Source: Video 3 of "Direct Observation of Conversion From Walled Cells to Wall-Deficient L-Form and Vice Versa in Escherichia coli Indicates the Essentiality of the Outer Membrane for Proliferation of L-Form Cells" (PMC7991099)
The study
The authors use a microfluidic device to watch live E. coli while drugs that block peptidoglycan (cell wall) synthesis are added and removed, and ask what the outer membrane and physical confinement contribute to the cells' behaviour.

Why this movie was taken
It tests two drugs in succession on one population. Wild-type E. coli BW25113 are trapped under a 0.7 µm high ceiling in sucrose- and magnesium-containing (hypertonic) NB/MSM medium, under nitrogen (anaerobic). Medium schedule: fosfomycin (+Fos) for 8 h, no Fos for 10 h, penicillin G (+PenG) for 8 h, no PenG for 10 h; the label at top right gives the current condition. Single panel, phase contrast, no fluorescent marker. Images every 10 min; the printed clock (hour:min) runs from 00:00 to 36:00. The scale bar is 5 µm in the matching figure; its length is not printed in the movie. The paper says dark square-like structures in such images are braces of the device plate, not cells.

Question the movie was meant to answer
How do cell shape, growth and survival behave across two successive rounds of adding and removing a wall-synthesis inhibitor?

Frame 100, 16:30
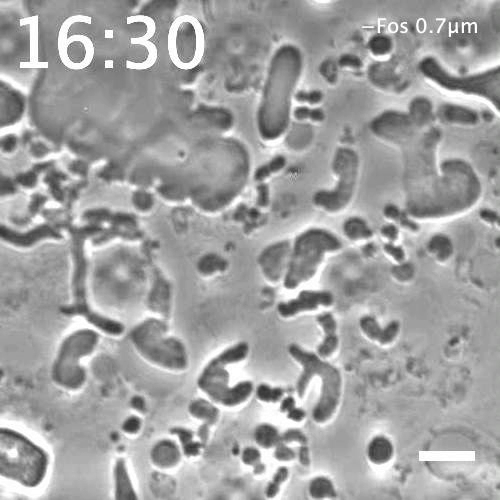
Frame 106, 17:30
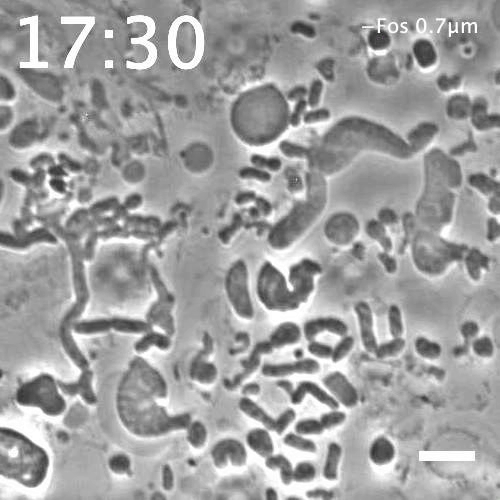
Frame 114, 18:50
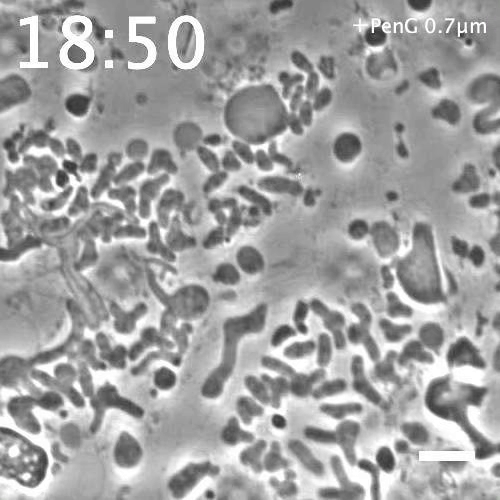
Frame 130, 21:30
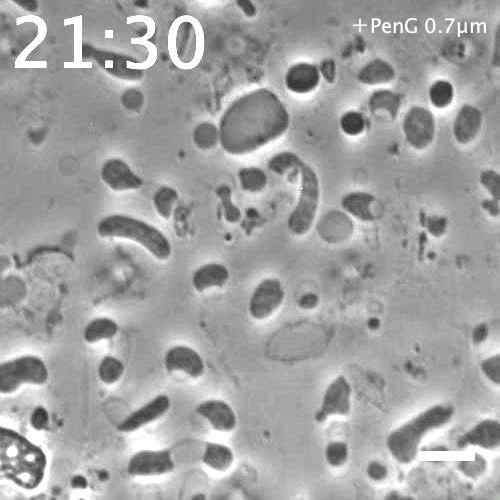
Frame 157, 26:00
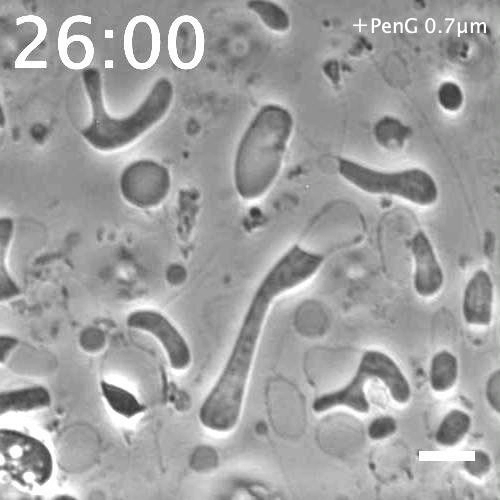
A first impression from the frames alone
Knobs, beads and rod-width arms form away from the swollen periplasm, while the face under the dome stays smooth. Frames: at 14:20 fragments lie on the side facing away from the old dome. At 28:40 the lobed cell has a nearly flat face under its dome and a ragged, beading opposite side. At 30:30-30:50 its dome lies on another side and the arms leave from faces without a dome. Established: PBP1a/1b need the outer-membrane lipoproteins LpoA/LpoB, and Tol-Pal links outer-membrane constriction to division. Inference: close apposition of outer and inner membranes may be needed locally to restart wall synthesis or scission, giving a single cell competent and incompetent faces. Flow direction and periplasmic pressure flattening the domed face are alternatives.

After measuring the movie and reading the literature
Recovering E. coli bud away from swollen periplasm
In the few wall-less E. coli that could be followed as they rebuilt their wall, knobs and clefts mostly began on edges without a swollen fluid-filled dome, while the edge under the dome stayed smoother; why is untested.

The decisive tests of cause could not be run: no movie opened has an outer-membrane label, a wall label during recovery, lpo mutants or reversed flow. What follows is about position only.

When wall-synthesis drugs are washed out, swollen E. coli rebuild a wall and break into small cells. Many carry a clear dome, apparently expanded periplasm, on one side. The first reader said knobs avoid that side. In the main movie this holds in 3 of 3 domed cells followed: the stump cell (frames 82-92), a neighbour (frames 75-80) and the lobed cell (frames 165-187). The two late examples the reader gave are one cell at two times. Some of its knobs flank the dome rather than oppose it, and most domes in this movie point up, so flow is not excluded here.

The cefsulodin, 1.1 um field of Video_2 is the better test, because its domes face several directions. Six cells were counted there. At frame 114 all six have no dome-side notch and at least two elsewhere, 0 versus 47 in total; the three cleanly traced cells give 0 versus 23. Several things shrink this contrast. The other edge was already about twice as notched before recovery (0.29 versus 0.56 per 100 px, frame 96). At onset, frame 104, rates were close (0.61 versus 0.93). Fragments add 'other' edge, bright interiors add false notches, and the dome areas were drawn unblinded. It is one field.

Mutants give a handful of cells. Two delta-pal cells cleft from the dome-free edge, one clearly over about five hours before the domed face is cut; a third, which faded soon after, scalloped on its light-facing side. One lppDeltaK58 cell agrees. Pal and covalent Lpp linkage therefore look dispensable, on slight evidence.

Local closeness of the two membranes is a possible cause (0.3). Tension smoothing the domed face (0.35) fits its earlier smoothness, and old wall remnants that both anchor the outer membrane and seed regrowth (0.25) also remain. The interpretation cannot be decided.

The source reports division of cytoplasm inside an intact outer membrane, and suggests a low ceiling pushes the membranes together. The passages read do not say which face divides; Fig 2 was viewed, Fig 6 and the supplementary PDF were not. In V. cholerae a minority of recovering spheroplasts make rods opposite the periplasmic excess. This is therefore a new case of a known kind; what is added is the edge count in E. coli and one-sided clefts that finish through the domed face.

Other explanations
1. Mechanical: periplasmic pressure or membrane tension keeps the domed face smooth. FOR: domed faces were already smoother before recovery (frame 96: 0.29 versus 0.56 per 100 px). AGAINST: inward clefts also start on the other side. Likelihood 0.35.
2. Shared history or reversed cause: remnant or new wall on one face both tethers the outer membrane and seeds regrowth, so the dome sits elsewhere. FOR: the dome relocates on one cell while arms stay at their end; wall label during drug treatment is patchy (Fig 3). AGAINST: in the Cef field domes exist hours before knobs, which excludes new wall as their origin but not remnants. Likelihood 0.25.
3. Flow: not excluded in the main movie, where most domes point up. Unlikely in the Cef field, where domes face right, down, up and upper-left of their cells. Likelihood 0.05.
4. Segmentation, fragment counting or unblinded dome drawing: inflates the ratio, but scalloping of one edge is visible by eye in D, E and F. Likelihood as the whole explanation 0.05.

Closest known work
Nearest, opened at keyword passages: PMC10602287, V. cholerae spheroplast recovery. In the about 6% that fail to engulf a one-sided periplasmic excess, 'rod-shaped cells are formed at the opposite side of the periplasmic excess' (Fig 1B legend); the text also calls the protrusion 'juxtaposed' to it. It likens these to cefsulodin E. coli spheroplasts. Same: outgrowth away from the excess. Left as new: E. coli L-forms with many knobs and clefts per cell, an edge-by-edge count in one field, a few mutant cells, and a one-sided cleft that finishes through the domed face.
PMC7991099 (source, opened): division inside intact outer membrane; face not analysed.
PMC4458516 (abstract only): CpoB links PBP1B-LpoB and Tol; mechanism lead.
PMC12132463 (abstract only): Myxococcus outer membrane divides after wall fission.
Ranjit and Young 2013 and Billings 2014, the E. coli spheroplast recovery papers, were not opened and could hold the same observation.

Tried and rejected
Flow as the cause in the Cef field; not excluded in the main movie. First segmentation discarded because bright interiors were traced as edges; it gave 0 versus 53 at frame 114, and a check only reduces the fault. Video_1 (no recovery) and WT PenG 1.1 um (almost no division) could not serve as controls. Drift by phase correlation failed for frames 176-184; shifts were <1 px for 80-87, 160-168 and 184-187, and 5 px for 168-173. No repeated frames. The contrary delta-pal cell is probably dying but stays in the tally.

